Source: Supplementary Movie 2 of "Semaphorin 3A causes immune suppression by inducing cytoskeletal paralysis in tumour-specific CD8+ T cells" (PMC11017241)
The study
The authors examine whether semaphorin-3A (SEMA3A), a secreted guidance protein that can be made by tumours, affects CD8+ T cells that carry its co-receptor NRP1. They use mouse tumour models, live imaging of T cells and patient tissue.

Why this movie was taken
It is the SEMA3A condition of a two-condition comparison; a separate movie shows control IgG. CD8+ T cells (mouse), activated for 48 hours, are filmed immediately after being dropped onto a surface coated with immobilized ICAM-1 and anti-CD3 antibody, which mimics an activating target. The medium contains 5 µM recombinant SEMA3A S-P (Sema and PSI domains). Imaging is label-free interference reflection microscopy (IRM), a single greyscale panel; in IRM, areas of close contact between cell and surface generally look dark against the grey background. One frame per second, with the frame number and clock (min:s) printed, about 10 min in all. Scale bar 10 µm.

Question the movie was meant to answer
How do T cells make contact with an activating surface when SEMA3A is in the medium, in number, size and speed of spreading of the contact areas?

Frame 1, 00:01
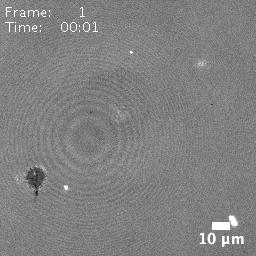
An activated CD8+ T cell meeting its target has to turn a brief touch into a broad, tight contact, the immunological synapse. Here the target is reduced to two molecules: anti-CD3 engages the T cell receptor complex, and ICAM-1 binds the integrin LFA-1. In T cells generally, receptor signalling raises LFA-1 affinity and drives Arp2/3-dependent actin growth at the cell edge, so the cell flattens outward within a minute or two. SEMA3A in the medium can bind NRP1 with plexin-A co-receptors; in neurons, plexin signalling collapses growth cones by restraining integrins and remodelling actin. The experiment asks whether T cells so exposed still land, adhere and spread normally.

At one second, almost the entire surface is free of close contacts, as expected while cells are still sinking through the medium. One cell has already formed a dark contact about 10 µm across, with a thin extension of a few micrometres that is probably a membrane process or trailing tether. Since its landing was not filmed, its spreading speed cannot be known. Faint bright patches elsewhere might be cells hovering just above the surface, but could equally be debris. SEMA3A's effect cannot be judged yet, and will need the control for comparison.

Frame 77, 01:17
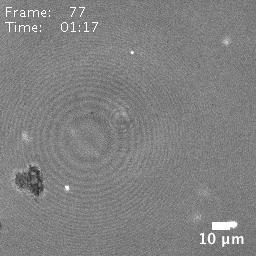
The attached T cell's footprint reshapes while a second contact grows beside it. Specks of close apposition, beneath a faint patch already present at one second, enlarge slowly until about 0:39. They then expand faster and meet the first footprint by about 1:04, giving a two-lobed contact about 16 µm across. A second cell landing alongside is likely, since the contact begins separately; a protrusion of the first cell touching down away from its body is also possible. Patchy starts suit microvilli or ruffles touching first, followed by receptor- and LFA-1-driven actin spreading, so SEMA3A has not abolished contact growth here.

The original footprint narrows to about 7–8 µm, loses its thin extension as a separate feature, and gains paler interior patches, suggesting local membrane lifting, perhaps through actomyosin contraction. Elsewhere, a bright patch drifts nearly 20 µm without forming a dark contact, and others appear, probably cells not yet adhering. Without the control, slow recruitment cannot be attributed to SEMA3A rather than settling.

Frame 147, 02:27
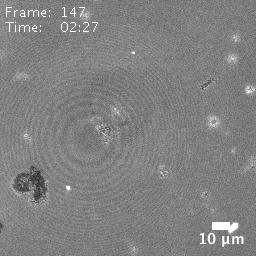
More T cells are now reaching the surface, but most stay at tentative contact instead of spreading. Several bright, granular patches appear from about 1:40. One persists for nearly 50 seconds with only a small, fluctuating dark centre, probably membrane ruffles or microvilli hovering or touching intermittently without enough LFA-1 and receptor engagement to spread. A speckled patch near the field's centre behaves similarly, its dark spots coming and going over roughly a minute. Another cell progresses from faint specks to a narrow dark streak about 10 µm long by 2:27, so its tight adhesion is confined to a strip, perhaps the edge or underside of a polarised, crawling cell.

The attached pair keeps remodelling. A pale cleft opens between the lobes, favouring two cells over one. One lobe rounds to about 10 µm with a paler interior; the other lengthens to nearly 20 µm. Thus firm adhesion remains possible in SEMA3A. Weak conversion of touches into spreading would fit plexin-mediated integrin restraint, but the control must show whether it is unusual.

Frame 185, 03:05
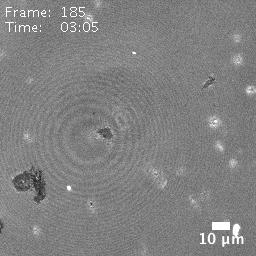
The T cell near the field's centre now converts hesitant touching into firm adhesion. Its flickering specks gather into a small dark patch by about 2:40, which fills in by 2:52 and reaches roughly 8 by 6 µm at 3:05. After about a minute of probing, enough anti-CD3 and ICAM-1 bonds have probably formed to stabilise LFA-1 adhesion and let actin press the membrane down between the first touch points. The earlier note grouped this cell with those failing to spread; it was delayed rather than blocked. The streak-shaped contact also widens into a wedge without rounding out into a full synapse.

Most other cells remain uncommitted. Several pale patches shift or elongate, probably ruffling or drifting close to the surface, and one tiny dark contact appears around 2:33 but is gone by 2:59, suggesting a touch that failed to hold. The attached pair stays adherent with modest edge remodelling. Delayed, selective adhesion would fit SEMA3A restraint, but ordinary cell-to-cell variation could produce it too.

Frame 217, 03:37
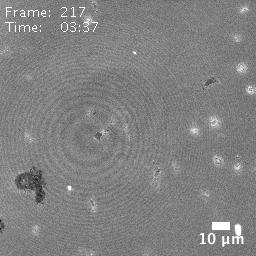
The central T cell is losing the contact it had just made, so the earlier reading of stabilised adhesion was premature. Its footprint stays broad and wedge-shaped until about 3:13, then shrinks steadily, leaving roughly 4 µm of close contact by 3:37. Loss is mainly from one side, where pale, lifted membrane now borders the remnant. Probably LFA-1 and receptor bonds there release faster than actin growth renews them, perhaps with myosin pulling the edge inward; a crawling cell shifting its grip could look similar.

A second cell, toward the lower right, repeats this on a smaller scale: its dark contact grows to about 3–4 µm by 3:21, then breaks into specks. New pale patches show cells still arriving, mostly without firm contact. The streak-shaped contact becomes more compact, while the attached pair stays adherent and its cleft largely closes. Unstable early contacts would fit plexin-mediated integrin restraint, but this movie alone cannot assign them to SEMA3A.

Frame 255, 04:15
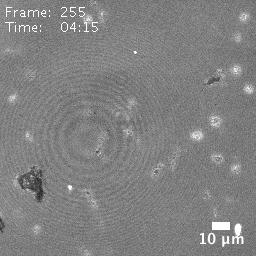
The T cells are exchanging footholds rather than building synapses. The central cell's remaining contact dissolves by about 3:50 into a beaded line of touch points, and by 4:09 a new dark spot of only 2–3 µm has formed roughly 10 µm from the old one, at one end of an elongated pale patch. This favours a cell shifting its grip, as in crawling, over simple detachment. The cell to its lower right gathers its specks into a similarly small spot by 4:02, which persists without expanding.

The streak-shaped contact lengthens to about 8 µm and advances slightly, with pale, probably ruffling membrane at one end and a thin tail at the other, strengthening the idea of a polarised, migrating cell. The attached pair loses some contact along its outer edge and becomes more triangular, probably as actomyosin pulls the margin inward. Most other cells still hover. Motility without spreading suggests adhesion is limiting, but SEMA3A's role still needs the control.

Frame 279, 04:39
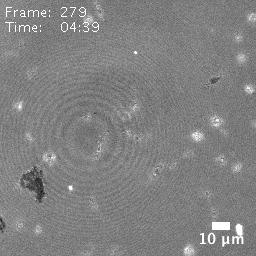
T cells keep arriving, but the newest one stalls at the probing stage. Beside the attached pair, a bright spot at 4:23 broadens by 4:27 and becomes a granular patch about 7 µm wide with dark specks by 4:31. This is probably a cell settling until its microvilli or ruffles touch. The specks do not merge by 4:39, though eight seconds is too short to call this failed spreading.

Established footholds flicker or fail. The central cell's compact spot lasts until about 4:31 and has broken up by 4:35, leaving a pale, elongated patch with scattered touch points, so the re-gripping proposed earlier did not hold. The cell to its lower right loses its spot at about 4:19–4:23 but has regained it by 4:31, so it is probably touching the same place repeatedly rather than letting go. The streak-shaped contact shortens to 5–6 µm as its tail thins into dots, consistent with rear release in a crawling cell.

The pair's outer edge retracts about 1 µm while its pale interior partly darkens, so membrane there probably re-adheres. LFA-1 adhesion can therefore be sustained in SEMA3A, but few cells achieve it.

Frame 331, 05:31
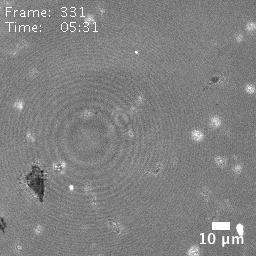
The T cells are losing close contact faster than they gain it. The elongated cell near the field's centre keeps a few touch points at 4:48, then fades by 4:56 and is gone by 5:05, probably because its membrane lifted beyond IRM's range. That weakens the crawling interpretation for this cell in favour of detachment. Near the lower right, another cell's small dark contact forms by 4:56 and disappears by 5:31.

The newcomer beside the attached pair keeps its specks separate for nearly a minute, so it has now failed to spread, yet its patch shifts about 7 µm while neighbouring patches hardly move. Bulk drift is therefore unlikely; weak, short-lived bonds probably let it crawl or roll.

The streak-shaped contact shrinks to about 4 µm, with pale, probably ruffling membrane alongside. The pair's outer edge retracts about 2 µm, half of it after 5:22, leaving dotted remnants, while its interior darkens. Its total close contact falls by about a seventh. Actomyosin is probably pulling in the margin while the core stays adherent. Insufficient integrin adhesion fits, but SEMA3A's contribution remains untested here.

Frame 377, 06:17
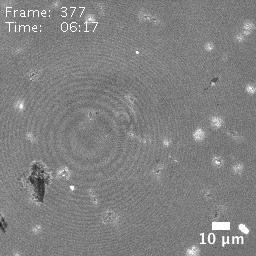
The adherent pair of T cells is remodelling its contact more than losing it: close-contact area falls by less than a tenth over this interval. The outer edge draws in by about another micrometre, mostly before 5:48. The upper half then becomes a patchwork of dark areas amid spreading pale, granular membrane, while the core in the lower half stays continuous. Probably the membrane ruffles and lifts locally where LFA-1 and receptor bonds turn over fastest, with actomyosin tension drawing in the margin, though a shape change in a crawling cell could look similar.

Elsewhere cells keep probing. The newcomer beside the pair shifts about 4 µm away with its specks still unmerged, supporting weak, short-lived bonds. Below it, an elongated patch rounds by 6:17 to about 9 µm of fine specks, probably ruffles or microvilli touching. Toward the lower right, a narrow contact of about 3 µm persists from roughly 5:39 without growing.

The streak-shaped contact holds at 4 µm, so adhesion can persist without spreading. New arrivals argue that spreading, rather than cell supply, is limiting; SEMA3A restraint remains one possible cause.

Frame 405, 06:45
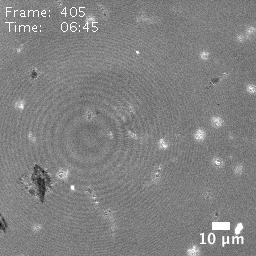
Most T cells still probe without spreading, but one now turns its touches into a firm foothold. Above the attached pair, a granular patch of separate specks condenses by about 6:31–6:36 into a dark spot roughly 4 µm across, which holds to 6:45 without expanding. Enough LFA-1 and receptor bonds have probably formed to hold the membrane down, but not to sustain actin-driven spreading.

The pair shifts its grip sideways. Close contact grows on the flank facing the newcomer and recedes on the outer flank, where the second cell had first spread, so the total rises only slightly as the upper half darkens into a pointed outline. A small patch on the outer flank re-touches around 6:36. This fits actin protrusion on one side and retraction on the other. The streak-shaped contact stays near 4 µm, and a thin pale process reaches several micrometres ahead from the end opposite its tail. That is the same end that ruffled earlier, so the cell's polarity seems unchanged.

Other contacts falter. The rounded patch below the newcomer elongates by 6:31 without joining its specks, and the lower-right contact shrinks to about 2 µm. Unstable growth of contacts still fits SEMA3A restraint of integrins, pending the control.

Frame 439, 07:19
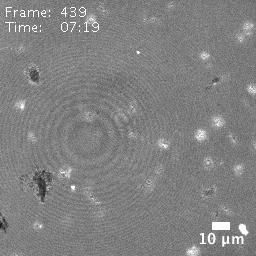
Two T cells now progress from probing to spreading, so the small foothold above the attached pair was a pause and not the limit the last note suggested. That contact stays near 4 µm until about 7:02, then grows to roughly 8 by 5 µm by 7:19, ringed by pale, granular membrane. Accumulating receptor and LFA-1 bonds probably let actin push the edge outward. Toward the lower right, another cell's faint specks darken from about 7:02 and gather by 7:08 into a granular contact about 6 µm long, still incompletely sealed. Its pale patch has stayed in that place for about four minutes, so commitment followed long probing.

The attached pair moves the other way: its close contact shrinks by about a quarter as the upper half breaks into specks while the lower core holds. The streak-shaped contact stays a spot of 4–5 µm with a thin tail. Most other cells remain hovering or lightly touching. SEMA3A therefore does not prevent spreading; whether it delays it, or cells simply vary, needs the control.

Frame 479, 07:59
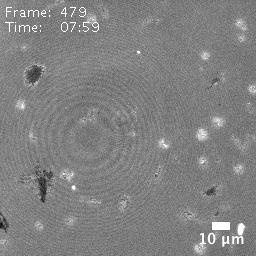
One T cell now achieves the broad spreading that most others have not managed. Above the attached pair, the contact that had stalled as a small spot grows from roughly 8 by 5 µm to 10 by 7 µm, doubling its area and filling in as a nearly continuous, rounded footprint with a narrow pale rim. Actin growth at the edge is probably pushing outward in all directions, with LFA-1 and receptor bonds securing each advance, as expected for an early synapse.

Toward the lower right, the other committed cell seals its granular contact, mostly by 7:32, but then grows only slowly, to about 6 by 4 µm, so firm adhesion does not guarantee fast spreading. Just below it, a neighbour keeps only a small, fluctuating foothold. A new arrival nearby progresses from a faint patch to unmerged specks.

The attached pair holds its lower core while its upper contacts fragment and reform, and the streak-shaped contact stays narrow. SEMA3A therefore leaves the spreading machinery usable; whether it makes commitment rarer or later needs the control.

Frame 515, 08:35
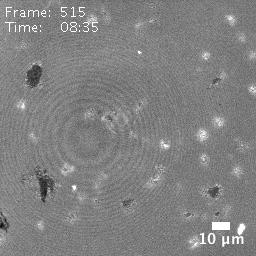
Another T cell now commits, while two that had already adhered extend their contacts. Midway between the attached pair and the lower-right cell, a patch of flickering specks begins to condense at about 8:20 and reaches roughly 6 by 3 µm of dark, still grainy contact by 8:35. Enough receptor and LFA-1 bonds have probably formed to hold the membrane between its first touch points. The lower-right cell rounds out to about 6 by 5 µm with a pale rim, gaining roughly a fifth in area.

The early synapse above the pair keeps spreading: its area rises by about 40% as it lengthens to about 13 µm, widens slightly to 8 µm and becomes more evenly dark, so edge protrusion probably still outpaces contraction. The pair's lower contact broadens along one side, while the streak-shaped contact stays a spot of about 5 µm whose tail joins it only briefly, around 8:10–8:14.

Most other patches remain specks, some shifting or elongating. Commitment in SEMA3A is staggered and still uncommon, but only the control can show whether it is delayed.

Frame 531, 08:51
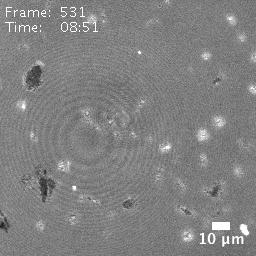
The T cells that committed most recently are diverging: one foothold fills in while another is redrawn. The cell midway between the attached pair and the lower-right cell enlarges its contact by about a third, to roughly 5 by 4 µm, and gains a clearer, more compact outline, so its first bonds have lasted and support modest spreading. The lower-right cell gradually loses close contact on one flank, leaving a narrower, angular footprint by 8:51, although its area falls by only about a tenth. Edge retraction on that side probably outpaced new LFA-1 and receptor bonds while the core held.

A neighbour beside it turns its small foothold into an oblique streak about 5–6 µm long with pale membrane behind, perhaps a crawling cell polarising. Near the pair, another faint patch stretches into a row of unmerged specks, while an elongated granular patch farther away fades, probably lifting off.

The early synapse stays near 13 µm long, and the pair's lower core persists beside a darkening side lobe. Stable adhesion remains possible in SEMA3A, but most contacts are still provisional.

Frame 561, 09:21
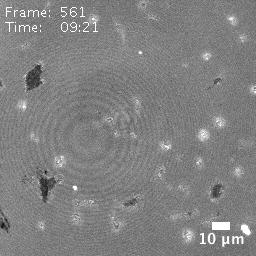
Two of the T cells with established contacts are still spreading, while weaker footholds fail. The lower-right cell enlarges its contact by about two-thirds, lengthening from roughly 7 to 9 µm. It grows along its length and away from the flank it lost, which stays largely free, so this is probably new actin-driven adhesion in another direction and not recovery of the old edge. The early synapse grows by about a tenth, to roughly 15 by 8 µm, and becomes angular, with pointed corners; perhaps adhesions anchor these while actomyosin pulls the margin between them. Beside the attached pair's core, the side lobe fills in until the two form one continuous triangular contact, without a net gain in area.

The cell midway between the pair and the lower-right cell stretches into an oblique contact about 7 µm long but thinner, amid widening pale membrane, suggesting polarisation more than radial spreading. The neighbour's oblique streak dissolves into specks by about 9:06, so its apparent crawling contact was short-lived.

A newcomer below the midway cell goes from a faint patch to granular, unmerged specks by 9:21, while a patch near the field's centre fades. In SEMA3A, firm adhesion can persist and expand once well established, but the control must show whether reaching that stage is unusually rare.

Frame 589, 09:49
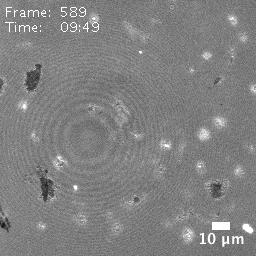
The committed T cells now follow different courses: most pull in their margins around adherent cores, but one is still spreading. The attached pair's contact loses its outward-pointing arm between about 9:35 and 9:40, leaving an elongated footprint with a grainy flank, so the triangular consolidation in the last note was temporary. The early synapse also loses its side corners after about 9:35 and narrows to a neck at one end while staying dark, giving up about a tenth of its area. Actomyosin is probably retracting edges where LFA-1 and receptor bonds are weakest.

The midway cell retreats furthest: its oblique contact shrinks steadily to a spot about 3 µm across, with pale membrane trailing beside it, so its polarised spreading was not sustained. The lower-right cell enlarges its dark contact by about a quarter, to roughly 9 by 6 µm, and gains a wider pale, granular rim by 9:49, so protrusion there is probably still being converted into adhesion.

Among probing cells, the row of specks near the pair fades by about 9:40, while touch points near the field's centre shift roughly 10 µm, probably a weakly held crawling cell. After nearly ten minutes in SEMA3A, few cells hold broad contacts; the control must show whether that is unusual.

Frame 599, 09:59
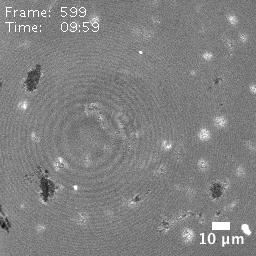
The T cells end the film divided between a few firm contacts and many that are only probing. The early synapse and the attached pair's core stay dark, so last interval's edge retraction did not become detachment. The lower-right cell keeps a compact core of about 9 by 7 µm while most of its pale rim disappears; the membrane there was probably a transient ruffle that withdrew without gaining adhesion.

Weaker contacts keep remodelling. The midway cell's spot becomes a small wedge with a thin, speckled extension, while the streak-shaped contact remains a spot of 4–5 µm with a dotted tail. Below the midway cell, new touch points appear from about 9:52, extending the specks into a broken row roughly 20 µm long, from either one elongated cell or two neighbours. Near the field's centre, one probing cell extends a beaded process while a neighbouring patch fades.

In SEMA3A, T cells can adhere and spread, but few of those seen maintain broad contacts. That would fit plexin-mediated restraint of integrins or actin, but needs the IgG comparison.

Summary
T cells turn touch into adhesion as anti-CD3 triggers receptor signalling, LFA-1 grips ICAM-1 and actin pushes the membrane outward. Here many cells settle, but most remain pale or speckled patches, probably hovering or touching only at membrane projections. One cell is already attached at 00:01; a second contact joins it by about 1:04, probably from a neighbouring cell. The pair's joint contact peaks near 210 µm² at about 3:05 and halves by the end: the second cell's lobe draws in from about 3:40 and survives only as specks, leaving a core that gains a side lobe on the opposite flank. The central cell forms an 8 by 5 µm contact by 3:05, begins to shrink it at about 3:15 and has lost close contact by 5:05. The clearest full spreading comes late: above the pair, a cell grows from a 3–4 µm foothold at 6:36 to 10 by 7 µm at 7:59 and about 15 by 8 µm at 9:21. The lower-right cell commits from about 7:02 and is larger than ever at 9:59. The midway cell condenses between 8:20 and 8:35, then retracts. Adhesion therefore depends on a changing balance between bond formation, protrusion and retraction.

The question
In SEMA3A, broad contacts are few, small and slow beside the paper's IgG control (Supplementary Movie 1). At 9:59, three broad contacts lie fully in view, counting the pair as one, with another cut off by the field edge; the control has about 13, some merged or cut off. Close contact totals about 300 µm² against 1,700 µm². Pale and granular patches number roughly 40 against 55, so fewer arrivals explain only part of the gap. From 5 to 40 µm², the cell above the pair takes about 54 s and the lower-right cell over 150 s, while the central and midway cells let go before reaching 40; five control contacts away from the edges take about 17–39 s. This is one field per condition, so variation and staggered settling still count.

Integrin restraint would fit, but so would excess contraction. In the paper's Supplementary Movie 5, a spread T cell shrinks to a small dark core ringed by granular membrane after SEMA3A and spreads again after blebbistatin, a myosin inhibitor. The pair's collapse looks similar, but myosin is not tested here.

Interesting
First, some cells stay in place without dark contact. Several pale patches right of centre persist from 3:37 to 9:59, moving little beyond the field's drift. Thin microvillar tethers might hold them, but gravity alone could too; confidence is moderate. Gentle flow with membrane-labelled cells, with and without LFA-1 blockade, would test this.

Second, spreading follows a long pause. Apparently the same pale patch sits where the cell above the pair later spreads from about 2:34, touches briefly near 4:34 and gains its foothold only at about 6:30; the lower-right cell waits from about 3:05 to 7:02. Jurkat T cells in a comparable IRM assay pause for tens of seconds to about two minutes, and the lag did not depend on ligand density (PMC7922487). SEMA3A might lengthen this pause; confidence is low from two cells. Landing-to-spreading times in SEMA3A and control, with calcium imaging, would test it.

Third, the streak-shaped contact persists and fluctuates without broadening. Fixed specks drift about 3 µm between 3:37 and 9:59 and the streak moves with them, so I withdraw my reading of net crawling. It might be a stalled contact, with moderate confidence in its lack of net movement. Drift-corrected tracking with actin and LFA-1 reporters, in SEMA3A and control, would test this.

